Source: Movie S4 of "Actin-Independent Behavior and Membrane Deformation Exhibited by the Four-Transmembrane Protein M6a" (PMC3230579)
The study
The authors over-express M6a, a protein abundant in the nervous system, in cultured cells and characterise the thin membrane structures found on and around the transfected cells, testing how these respond to drugs and to an antibody against M6a.

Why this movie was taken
It is one of a set of live recordings of isolated tubular membrane fragments, each with a different treatment. Here the treatment is the anti-M6a monoclonal antibody mAb 1B4, added gently to the culture medium (10 µg/ml according to the methods). The marker is M6a fused to a red fluorescent protein (RFP-M6a), shown in greyscale in a single panel; bright signal means RFP-M6a. The label "mAb 1B4" in the upper left corner marks the period when the antibody is present; frames without it are before addition. Fluorescence images were taken with a CCD camera every 10 s; the file has 32 frames. No clock or scale bar is seen in the frames checked. The cell line is not stated for this movie.

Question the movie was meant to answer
Does adding an antibody against M6a affect the shape or movement of the tubular fragments, and if so, how and when?

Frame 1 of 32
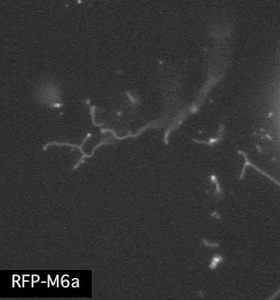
M6a is a four-transmembrane protein of the proteolipid protein family, abundant in neuronal membranes, where other work links it to filopodia and neurite growth. Over-expressed here as RFP-M6a, it marks thin membrane tubules lying apart from any cell body, so the signal reports membrane that carries the protein. A detached tubule probably has no continuing supply of membrane or new protein from a cell. Its shape should then depend on membrane tension and bending, on how M6a and lipids pack in the bilayer, on attachment to the substrate, and on any cytoskeleton left inside.

The antibody is about to test M6a from outside. If mAb 1B4 binds an extracellular loop, as its use on live material implies, its two arms could cross-link M6a within one membrane or bridge neighbouring membranes.

No antibody is present yet. The tubules are extended and slender: one long, bent network branches at its far end, a Y-shaped tubule lies nearer the hazy glow that is probably a cell, and short pieces and bright compact spots are scattered between them. Some stretches are sharp while others blur, so the tubules are probably only partly attached, with free segments rising out of focus or swaying during the exposure. One frame cannot show movement.

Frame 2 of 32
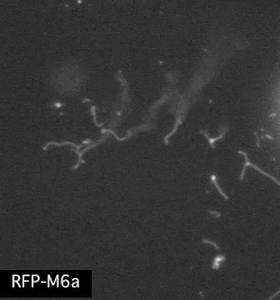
Before any antibody, the tubules behave as flexible membrane filaments held to the substrate at a few points. Within one interval, their free stretches swing and bend while several ends and the Y-shaped tubule stay put. A short tubule with a bright end pivots about that end and extends its tail, and one arm of a nearby bent piece swings upward around its bright junction. In the branched network, the arms near the junction rearrange, and a long blurred stretch now rises above the focal plane.

Neighbouring pieces move differently while stationary spots hold position, which argues against stage drift or uniform flow. Thermal bending, perhaps with local currents, is the likely driver, though residual cytoskeletal activity is not excluded. Apparent lengthening may be slack returning to focus rather than growth.

The earlier "one long network" now looks more like two or three overlapping tubules, since their blurred stretches have separated. This mobility is the baseline for judging mAb 1B4.

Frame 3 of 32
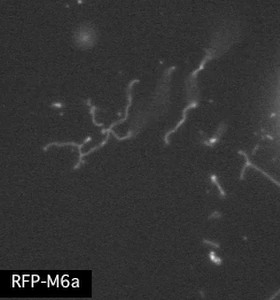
Still without antibody, the tubules keep swinging about their attached points, and more of their length now comes down into focus near the substrate. The tubule running up from the branched junction was a blurred arc and is now sharp to its hooked tip. It crosses a second tubule, whose near end holds its place while its far half waves out of focus. This supports the idea of overlapping tubules, although the image cannot show whether they merely cross or are joined there. The neighbouring long tubule keeps its lower end fixed as two of its stretches sharpen, so their brightening reflects focus rather than added M6a.

The sharp stretches are wavy rather than taut, suggesting slack membrane under little tension that still holds its tubular shape, perhaps through M6a packing or residual cytoskeleton. An out-of-focus body, probably floating, has shifted well away, so fluid currents may add to thermal bending. Meanwhile the small bent piece lifts or folds its arms, and the short bright-ended tubule pivots slightly.

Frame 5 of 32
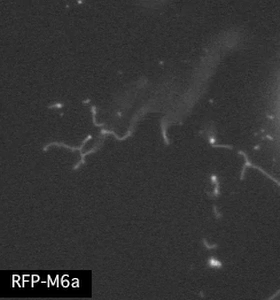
The tubules are still antibody-free and lift away from the substrate again, so their settling into focus was one phase of continuous fluctuation rather than progressive attachment. Over about 20 s the two longest free stretches fade into broad blurs while their lower ends stay anchored. M6a-bearing membrane is probably still there, spread by motion and defocus.

The crossing now looks like simple overlap. The tubule from the branched junction swings off the second one, whose near end and zigzag stretch hold their shape, so that stretch is probably stuck down along its length. This weakens the idea that the two are joined.

The small bent piece splays both arms from its bright junction, then lifts one and swings the other toward the motionless Y-shaped tubule; its earlier shortening was therefore reversible. The short bright-ended tubule pivots out straight, then kinks. Such easy bending probably means no stiff, continuous cytoskeletal core, though a thin remnant remains possible.

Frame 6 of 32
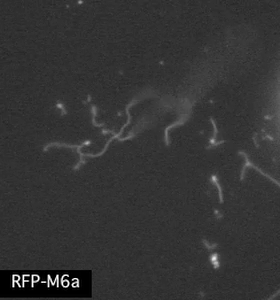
Without antibody, the tubules still fluctuate reversibly about their anchors. Over this 10 s interval, the tubule from the branched junction swings back across its neighbour and sharpens along much of its length before blurring at its upper bend. The neighbour's near end stays put despite that sweep, which again favours simple overlap. Its first stretch now softens while its far half swings to a new angle, so my suggestion that the zigzag is stuck down along its length looks too strong; attachment may be limited to a few points.

The long tubule beside them keeps its lower end fixed but bends sharply just above it, again suggesting flexible membrane. The small bent piece brings its raised arm into focus as the other swings and blurs, and the short bright-ended tubule loses its kink and straightens. Bends that form and relax this quickly fit passive bending by thermal motion or currents, without showing growth, fusion or breakage.

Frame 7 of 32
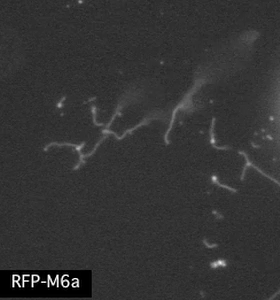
Still without antibody, the M6a tubules keep pivoting about fixed points. The tubule from the branched junction now runs straight past its neighbour before blurring upward, and the place where they cross has moved toward the neighbour's anchored end. A fused junction should stay at one point on both membranes, so this is further evidence for overlap, though a flat projection cannot exclude brief contact.

The long tubule keeps its lower end in place while its sharp bend opens and its far part extends away as a blur. The short bright-ended tubule swings its tail sideways about its bright end, and the small bent piece opens into an L, one arm reaching toward the Y-shaped tubule without visibly joining it.

The brightest compact cluster also turns by roughly a right angle, so it is probably a loosely tethered clump of M6a-rich membrane rather than firmly stuck debris. These varied swings fit passive motion, with no lasting shape change.

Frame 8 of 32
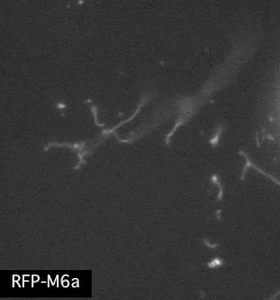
Without antibody, the tubules make another large, passive-looking excursion while their anchors hold. The long tubule keeps its lower end down, but its free part fans into a broad blur that starts closer to that end, so less of it now lies in focus near the substrate. The neighbour's zigzag becomes a rounded hook before fading, which supports attachment at only a few points.

The stretch between the branched junction and the crossing blurs, yet the crossing itself stays sharp and almost in place while the strands beyond it swing. The membranes may therefore be touching, or held to the substrate, at that spot. This tempers my case for simple overlap, especially as the strands are hard to tell apart beyond it.

The small bent piece lifts or folds its arms, and the short bright-ended tubule swings its tail down and curves it, while the Y-shaped tubule barely moves. The lost sharp length probably reflects defocus and motion rather than retraction.

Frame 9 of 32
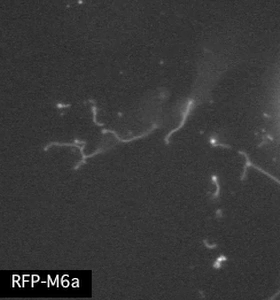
Still without antibody, the free membrane swings back toward the substrate and the stretches lost a frame ago return, so that loss was defocus and motion, not retraction. The long tubule keeps its lower end fixed and sharpens over roughly twice the length, with a gentle double bend, while its far part remains a blur. The neighbour's rounded hook relaxes into a shallow wave that stays in focus much farther along.

The tubule from the branched junction is sharp again at its base and now heads below the neighbour's anchored end, no longer through it. My suggestion that the two were held together at that spot therefore looks wrong, or any contact was brief; they may now cross farther out, where the strand fades.

The small bent piece lays one arm toward the Y-shaped tubule but leaves a visible gap, and the bright cluster turns again, showing a more lobed outline. The fluctuations remain reversible, giving a consistent baseline for mAb 1B4.

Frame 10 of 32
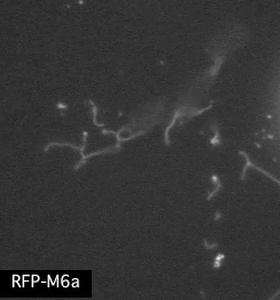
The antibody is still absent, and the tubules bend sharply without breaking, so the baseline includes tight folds as well as broad swings. The long tubule keeps its lower end fixed but now turns abruptly partway along. One thin arm comes into focus toward the small bent piece, while a blurred stretch continues far beyond it. The long tubule may therefore branch, although a single strand folding back or moving during the exposure could look the same.

The tubule from the branched junction turns up across its neighbour's first bend, and the two outline a small ring. Since they lay apart there one frame ago, this is probably renewed overlap or brief contact rather than fusion, and the crossing has not simply moved farther out as I suggested. At the junction itself, a short bright-tipped arm swings upright. The small bent piece lifts its extended arm and the short bright-ended tubule kinks its tail back, while the Y-shaped tubule holds still.

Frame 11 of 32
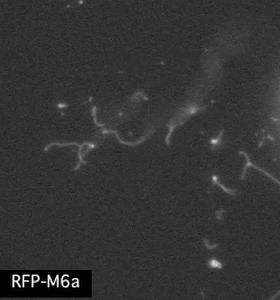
The M6a membranes remain antibody-free, and the ring seen one interval ago comes undone without visible breakage, so it was a transient overlap, not a fusion. The neighbour keeps its anchored end and now forms a single smooth trough, with no second strand crossing its first bend. The tubule from the branched junction has probably lifted away: its stretch toward the neighbour is gone from focus, and a hooked, bright-tipped piece above the neighbour may be its far end, although the link between them cannot be seen. At the junction, the bright tip swings down beside a small loop, perhaps where membrane curves up out of focus.

The long tubule loses its side arm and more of its sharp length, leaving a bright, blurred knot; this makes a moving fold more likely than the branch I raised, but does not settle it. The short bright-ended tubule straightens again and swings its tail to the other side, while the Y-shaped tubule stays still.

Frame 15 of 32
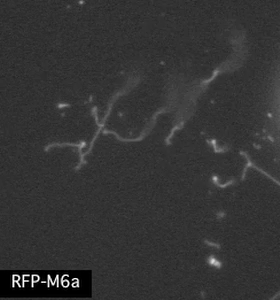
Antibody is still absent, and over about 40 s the M6a tubules keep cycling in and out of the focal plane on unchanged anchors. The long tubule first lifts until little more than its anchored tip is sharp, then returns within one interval. It now arches, with a blurred middle between its fixed end and a sharp stretch much farther out. Its bright knot shifted and then disappeared, which fits a moving bend or strand seen end-on better than a fixed branch or M6a cluster.

The tubule from the branched junction comes back into view as a continuous strand, supporting my guess that the hooked piece was its far end. It swings past the neighbour's anchored end and now crosses at the foot of the short upright piece beside it, again favouring overlap.

The short bright-ended tubule stays fairly straight, then curls upward within the last interval, while a small V-shaped fragment straightens and stays so. The Y-shaped tubule barely moves. The membrane shows no lasting collapse or breakage before mAb 1B4.

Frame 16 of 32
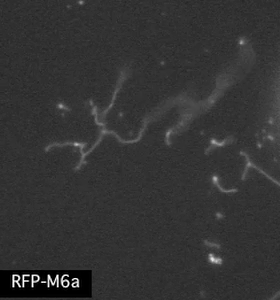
The M6a tubules are still antibody-free, and another 10 s brings reversible bending without lasting change. The long tubule keeps its lower end fixed, but the stretch above it bends upright and its sharp outer stretch blurs again. A bright spot appears at the far end of that blur, probably its tip dipping into focus or a segment seen nearly end-on, rather than M6a gathering there.

The neighbour holds its trough while its outer half swings over until its blur meets that of the long tubule. Both are out of focus there, so contact cannot be judged.

The tubule from the branched junction keeps its base but no longer runs straight through the crossing. It kinks there, and its far part swings more upright and sharpens. The bend could mean brief contact or drag at the overlap, though a free strand could bend this way too. The short bright-ended tubule opens its curl and extends its tail, while the small bent piece spreads its arms to opposite sides.

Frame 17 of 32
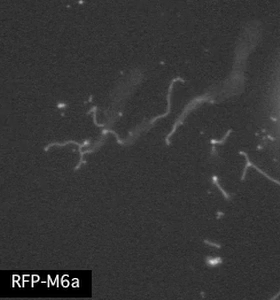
The antibody is still absent, and the M6a tubules separate and re-extend without visible breakage, so the meeting of blurs one interval ago was probably overlap at different heights. The neighbour keeps its anchored end while its middle lifts into a blur and its outer half comes down into focus as a wavy strand with a hooked tip, clear of the long tubule. With both ends sharp and only the middle raised, it behaves as a slack, flexible filament.

The long tubule straightens above its fixed lower end, and the bright spot at its far end is gone, which fits a passing focus or end-on effect better than gathered M6a.

The tubule from the branched junction blurs on both sides of the crossing, yet the neighbour's first stretch and the short upright piece stay sharp there. Its kink therefore probably did not mark a firm bond. Those two sharp pieces appear continuous and may be one tubule. The short bright-ended tubule straightens, while the Y-shaped tubule holds still.

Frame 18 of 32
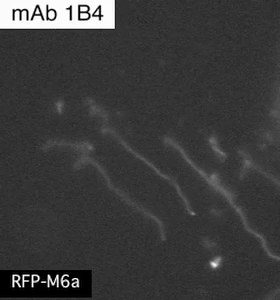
The antibody has just been added, but the tubules' first response looks mechanical: the liquid entering the medium probably drags them like streamers. All three long tubules keep their anchored ends and swing into nearly parallel paths pointing the same way, and the small bent piece turns with them. Antibody binding alone would not readily give separate membranes one shared direction.

The flow also tests their attachments. The tubule from the branched junction and its neighbour lie well apart along their lengths, so their crossings were overlap. The long tubule extends as one strand beyond the field, which argues against the branch I once raised; the bright bump along it is probably the short bright-ended tubule's end lying beneath.

The anchors and the Y-shaped tubule blur while the free stretches sharpen, so the focal plane has probably shifted upward. The tubules remain slender and continuous, with no beading, swelling or breakage visible, so no effect of mAb 1B4 itself is evident yet.

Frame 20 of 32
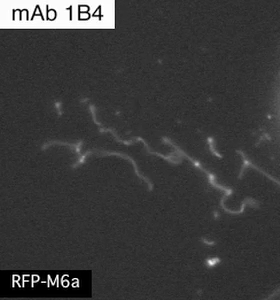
Over about 20 s, the tubules change from streamers into wavy, curled strands, probably because the flow from antibody addition is fading and slack membrane is recoiling. All keep their anchors. The tubule from the branched junction arches back, its neighbour becomes zigzag with a blurred loop at its far end, and the long tubule, which had run out of the field, curls into a hook.

M6a signal also begins to gather at fixed points. The base of the branched junction rises to about 1.7 times its pre-antibody level, and the branch point of the Y-shaped tubule gains about a fifth while its arms gain nothing. Returning focus should brighten both, so M6a-rich membrane is probably collecting at the branch points. The long tubule's bright spot, in place for two frames, may be the same thing, though a tight fold is possible. Antibody linking M6a within one membrane could cause this without any contact between tubules.

Farther along, the long tubule looks thick between two bright points, where the short bright-ended tubule probably lies alongside it. Continued pairing as the flow weakens would fit antibody bridging two membranes, but simple overlap is still possible.

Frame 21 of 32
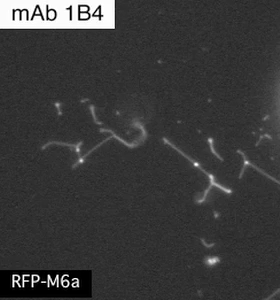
The antibody-treated membranes are now pulling straight and forming forks, the first shape change that fits mAb 1B4 linking M6a on touching membranes. The long tubule runs straight through its bright spot, in place for a third frame. Its hook has gone from the far end of the thick stretch and a thinner arm now leaves from the near end instead. The thick stretch carries about 2.6 times the signal of the single strand, roughly what the long tubule and the short bright-ended tubule would give side by side, so they have probably zipped together. A fold of the long tubule onto itself could add to this.

The tubule from the branched junction changes from a loose arch to a straight line that meets the neighbour, whose thickened continuation ends in a blurred curl. Such straightness suggests tension between two held points, as zippering would produce. The neighbour's pairing with the long tubule did not last, so that contact was probably overlap. Baseline crossings also came and went, so these forks must persist to count as adhesion.

The beads at the branch points keep growing: the Y-shaped tubule's is now about 1.5 times its pre-antibody level, with arms unchanged and no other tubule visibly touching it. Gathering of M6a therefore does not need contact between separate tubules.

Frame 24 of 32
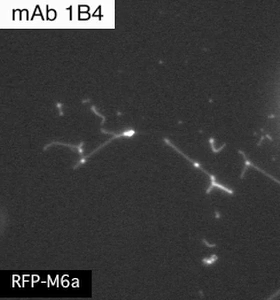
The antibody-treated membrane now collapses onto itself, the strongest sign so far that mAb 1B4 affects tubule shape. Within one 10 s interval, by about 210 s, the curled free end shared by the junction tubule and its neighbour condenses into two very bright lobes. By the next interval they form one compact body, which persists. Total signal of this network does not rise, although the clump is too bright to measure fully, so the sudden brightness probably reflects existing RFP-M6a membrane packed into a small volume, as if antibody bridges had zipped slack loops together. Coiling or rounding into vesicles could look similar.

The fork behind the clump also persists, making mere overlap unlikely, and from about 220 s both long systems nearly stop swinging. The long tubule keeps its fork and bright spot, while its loose arm bends back, blurs and shortens to a stub. As the arm shortens, the thick stretch gains about a quarter more signal and the fork as a whole stays nearly constant, so the arm's membrane has probably been drawn into the zipped stretch.

The small bent piece still curls its arm freely, so the antibody does not simply stiffen tubules. Arrest seems to need membranes held together, even though M6a beads form without such contact.

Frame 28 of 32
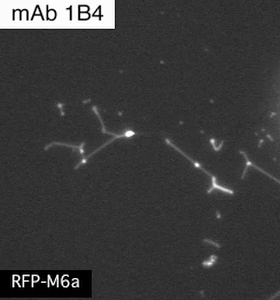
The antibody-treated network now tightens and stays locked, as if mAb 1B4 bridges hold its contacts and take up the remaining slack. The neighbour's wavy stretch is still bent at 240 s, then pulls nearly straight within one interval and stays so, while its ends and corner keep their places. Where its excess length goes is not visible: the clump rounds up, but it is too bright to show whether it gains membrane, and the fork does not visibly advance. Line tension or relaxing membrane could also remove the waves.

The long tubule stays straight for 40 s, with its bright spot and fork in place, in contrast to its swings within 10 s before antibody. The thick stretch gains about a tenth more signal and then levels off. Its stub also persists, so the loose arm's shortening was probably real rather than defocus.

The small bent piece still folds its arm, while its bright end gains nearly a fifth in signal, perhaps membrane drawn in from the arm. A separate short fragment straightens, so free membrane remains flexible. The arrest therefore seems to come from adhesion and tension, rather than from general stiffening. A very faint thread extends from the clump toward the long tubule in the same place throughout, possibly a thin tether.

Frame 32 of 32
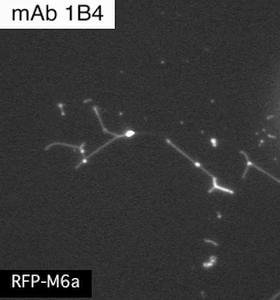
A second tubule now collapses onto itself, in the way expected if mAb 1B4 bridges M6a wherever membranes touch. The small bent piece stays folded in a V for about 20 s, its arms closing and then partly reopening, before it zips within one 10 s interval into a short, bright, two-lobed body that shrinks a little further one frame later. Its total signal stays about the same while its bright area shrinks by roughly a third, so existing RFP-M6a membrane has been packed into less space. Before antibody, this piece always reopened its folds, but 10 s of persistence is brief, and arms turned end-on could look similar.

The larger network stays arrested, with its clump, forks and straight long tubule essentially unchanged. The short separate fragment still flexes, so membrane without a partner or a fold against itself remains flexible.

The movie therefore suggests a sequence of flow drag, recoil, gathering of M6a at branch points, contact, abrupt collapse and arrest. Without a control antibody or monovalent Fab fragments here, cross-linking remains an inference, and the disturbance from the addition could have helped bring membranes together.

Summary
M6a-rich tubules lying apart from any cell act as slack membrane filaments held to the substrate at a few points. With no obvious supply from a cell, their shape probably depends on tension, membrane packing and contact. For the first 160 s (frames 1–17), before antibody, their free stretches swing, fold and cross reversibly. Thermal motion and currents are the likely drivers, as the long tubule leans the same way throughout; apparent shortening is mostly loss of focus. At about 170 s (frame 18), mAb 1B4 addition sweeps separate tubules in one direction without visible breakage; by 190 s they recoil into wavy strands and M6a starts to gather in beads at branch points. Straight segments and forks form by 200 s, and by 210 s the free ends of two tubules have condensed into one very bright clump. Large swings of the network stop by about 220–230 s, and its last obvious slack is gone by 250 s. By about 300 s a separate bent tubule also compacts. Antibody bridges, within one membrane and between touching membranes, would explain this sequence, but the bridges themselves are not seen.

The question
Adding mAb 1B4 is followed by lasting changes in both shape and movement, so the movie answers this partly: effect and timing are clear, cause is not. Frames 1, 7 and 11 show long free stretches bending reversibly. Frame 18 shows flow drag, and frame 20 loose tubules with the first beads. Straightening and forking are clear at frame 21, about 30 s after the antibody appears; the clump forms at frame 22, and the network is nearly still from frame 23–24. Frame 32 retains this state and shows the compacted bent piece. The delay and persistence argue against flow alone. This movie has no control antibody or mock addition, but in the companion recordings untreated tubules keep moving and sometimes break, and tubules given latrunculin B or methyl-β-cyclodextrin show no such collapse, so adding liquid is not enough by itself.

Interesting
First, collapse is abrupt and seems to need contact: slack ends and the bent piece compact within about 10 s, while a short separate fragment still flexes. This could mean adhesion zips up once bending resistance is overcome. I am moderately confident; monovalent Fab, then a secondary antibody to cross-link it, would test it.

Second, beads grow at branch points without contact between tubules. The Y-shaped tubule never visibly touches another, yet its branch point ends about 1.6 times brighter than before antibody while its arms do not brighten. This could be clustered M6a or a small membrane swelling. In a companion recording of a whole cell, mAb 1B4 gathers M6a into bright stretches while the GFP-PH membrane reporter at first stays more even, which favours clustering. The forked stretch is different: its signal, almost four times that of a single strand, fits several tubules packed together. I am moderately confident of gathering; a second lipid dye and electron microscopy would separate clusters from swellings.

Third, a very faint thread runs from the clump toward the long tubule and keeps its place for about 100 s. It could be a thin tether transmitting tension, perhaps with less M6a. It is probably real, but my confidence in its role is low; laser cutting, with recoil measured, would test it.

